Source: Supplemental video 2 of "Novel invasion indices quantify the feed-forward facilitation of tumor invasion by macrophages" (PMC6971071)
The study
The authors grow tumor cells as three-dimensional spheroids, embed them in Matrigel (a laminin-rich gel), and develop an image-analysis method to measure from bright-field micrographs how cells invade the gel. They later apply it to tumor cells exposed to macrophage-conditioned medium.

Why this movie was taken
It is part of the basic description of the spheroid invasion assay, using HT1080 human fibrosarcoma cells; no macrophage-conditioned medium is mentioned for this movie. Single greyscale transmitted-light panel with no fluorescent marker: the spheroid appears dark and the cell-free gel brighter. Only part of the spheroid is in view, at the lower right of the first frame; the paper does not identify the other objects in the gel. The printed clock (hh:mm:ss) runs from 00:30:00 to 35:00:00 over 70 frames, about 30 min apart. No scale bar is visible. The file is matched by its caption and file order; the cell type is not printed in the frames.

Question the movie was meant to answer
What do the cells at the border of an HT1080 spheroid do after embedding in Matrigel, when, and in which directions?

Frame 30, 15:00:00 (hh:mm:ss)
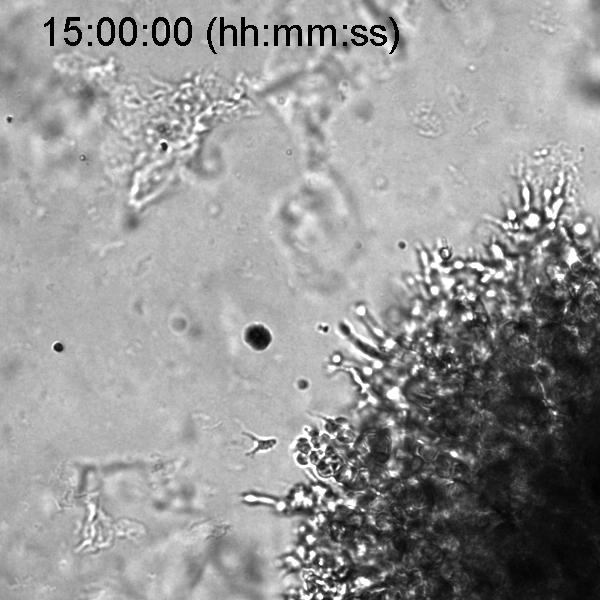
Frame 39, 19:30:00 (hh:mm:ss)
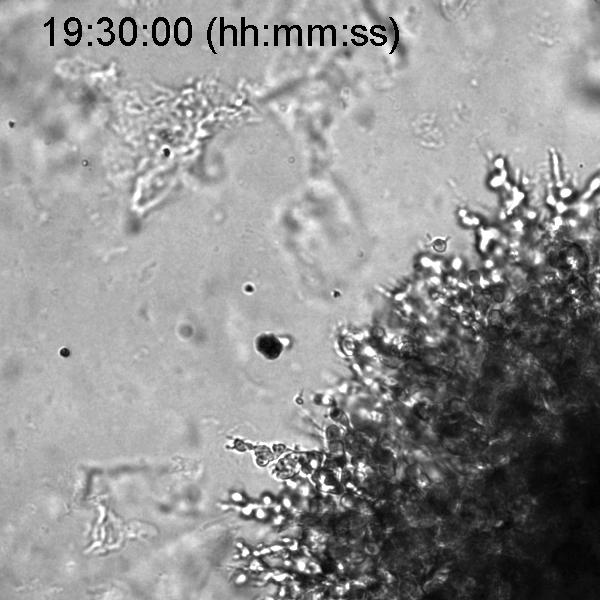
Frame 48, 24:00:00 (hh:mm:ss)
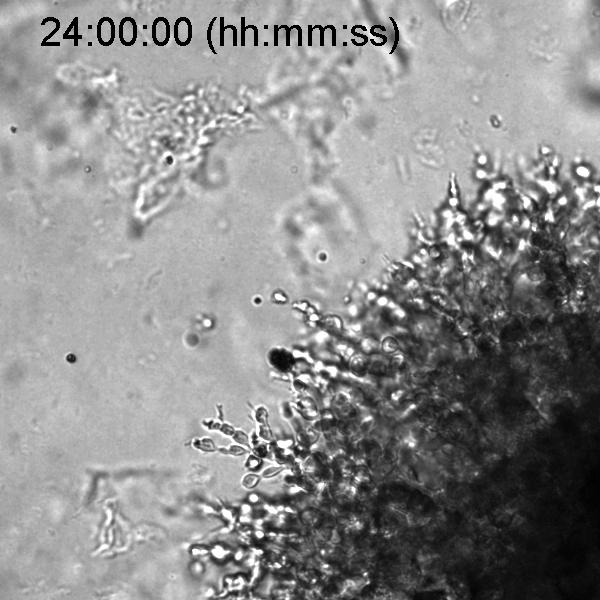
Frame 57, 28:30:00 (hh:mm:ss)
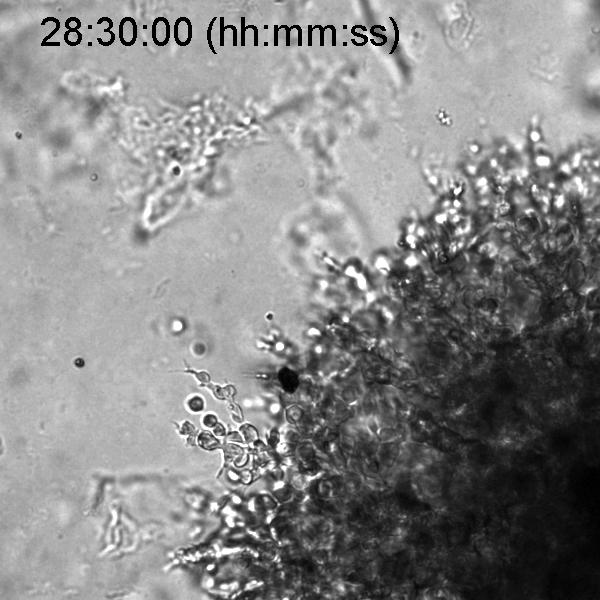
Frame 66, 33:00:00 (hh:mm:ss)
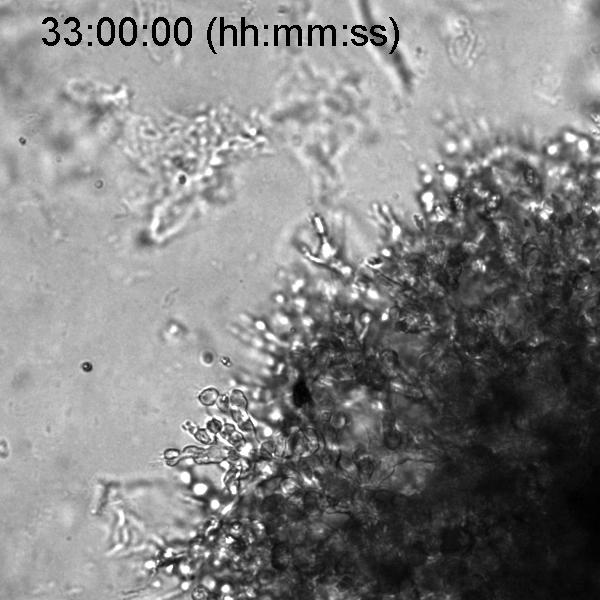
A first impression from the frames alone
Small free bodies crawl outward, then round up and behave like passive gel markers. Seen: the dark body leaving at 15:00 moves outward until about 18:00, then stays a compact dark dot that drifts inward much like the nearby dark object until at least 29:00. The body seen at 19:00 also stalls by 21:00 and then shows only slight inward drift. The thin body freed by 29:00 shrinks to a granular spot by 31:00. All look smaller than rim cells. Established: detached cytoplasmic fragments of some cell types can crawl for a time without a nucleus. Inference: these may be motile fragments with a limited running time, although small or dying cells, or cells leaving the focal plane, fit too.

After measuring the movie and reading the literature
Two tiny bodies crawl, round up, then drift
In one movie of a tumour-cell ball invading a gel, two bodies much smaller than a rim cell crawl freely for about two to four hours, become compact and then drift with the gel; at least one other free body keeps moving for 11-12 hours, and what any of them is cannot be told without labels.

Untested first: nothing in this file shows whether any body has a nucleus or is alive, and there is no second HT1080 invasion movie. The identity reading is a guess.

As HT1080 cells invade Matrigel I noted by eye 11 bodies that looked free at some time. Two of 11, A and B, cleanly run, stop, become compact and drift. A appears at 15:00 beyond the tip of an elongated rim cell, moves outward at about 27 px/h and stops near 18:00. B, free by 19:00, moves about 38 px/h with a turn and is still by 21:00-21:30. C, a thread that becomes a granular spot, and E, larger and out of focus, are weaker.

After stopping, A moves (+20,+30) px over frames 38-56 and the nearby dark object (+20.5,+31.4). After subtracting a fitted gel field A and B keep about 1-1.6 px/h, within landmark error. Against pure passivity, A's residual always points one way and B's the other; the coarse field cannot exclude 1-2 px/h of real motion. The fall from about 30 px/h is clear.

A and B have cores of 5-7 px against 17 px for one round rim cell, a few percent of its volume if spherical. That favours cytoplasmic pieces, at about 40%. Dying small bodies (30%), small pausing cells (20%) and unseen tethers (10%) stay open.

Several results go against the title. D leaves near 17:30-18:00, moves for 11-12 h and reverses. B slows to 7 px per 30 min and speeds up before its stop. A is not strictly round later, and its area falls. Some detached-looking pieces rejoin. In LLC1 one small body pauses about 4.5 h and seems to move again. A fixed running time is therefore not supported.

Figures 3 and 4 and the passages read give whole-spheroid shapes and detached counts, not these bodies. The supplementary figures were searched by text only. The source is the only paper opened; motility or shedding of pieces without a nucleus appears in other systems in abstracts. What is left as new is a description of two bodies in one movie. A nuclear label with a viability dye would decide; DNA in A-like bodies after they stop would refute the fragment reading.

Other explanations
1. Small dying cells or apoptotic pieces (30%). For: dark, compact, A's falling area, C granular. Against: hours of active, shape-changing travel first, with a turn in B.
2. Small intact cells pausing or partly out of plane (20%). For: B slows and restarts, D stays motile, an LLC1 body pauses and seems to restart. Against: A and B do not run again before the front reaches them; size estimate 4-7% of one rim cell by volume.
3. Tips still joined by threads too thin or out of focus to see (10%). For: other detached-looking tips are continuous or met by strands within 30-60 min. Against: A stays tens of px from the rim for about 10 h with no visible thread.
4. Passive debris, stage drift or spliced frames for the running phase (near 0): landmarks move 1-3 px/h and smoothly. For the stopped phase passive transport is favoured, but slow motion of 1-2 px/h is not excluded.

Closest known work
Nearest paper opened: PMC6971071 (source, by passages and Figures 3-4). Same: detached cells counted in HT1080 and described as moving in LLC1. New relative to it: two sub-cell-sized bodies followed from run to stop, with gel drift measured. No other paper was opened.
Listing or abstract only, not opened: PMC10723291 (C. elegans distal tip cell fragments while migrating without Rac signalling; differs, mutant worm); PMC4552846 (cut anucleate Dictyostelium and leukocyte fragments bleb; differs, made by cutting); PMC13419584 (neutrophil cytoplasts in lung; differs, leukocytes in vivo); PMC12341899 and PMC6841717 (enucleated cells or amoebae migrate; differs, experimental); PMC6627020 (HT1080 nuclei in 3D pores; no fragments in the abstract); PMC8616115 (leading-cell detachment). Seven searches on titles and abstracts gave no HT1080 report of this sequence; that is weak evidence of absence.

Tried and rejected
'Small free bodies stop' as a general rule: rejected, 2 of 11 clean. 'Limited running time': not established (D, B's restart, LLC1 body). First landmark run used start points about 40 px too low for several landmarks; discarded for a check. Circle fit for scale failed, so no micrometres. The frame 57 round-cell size (13.8 px) was hand-placed and not relied on; using it would raise the volume ratio to about 8%. Tracks of A after about frame 60, B after about 53 and the tiny landmark after about 52 are not trusted, because the front overlaps them.

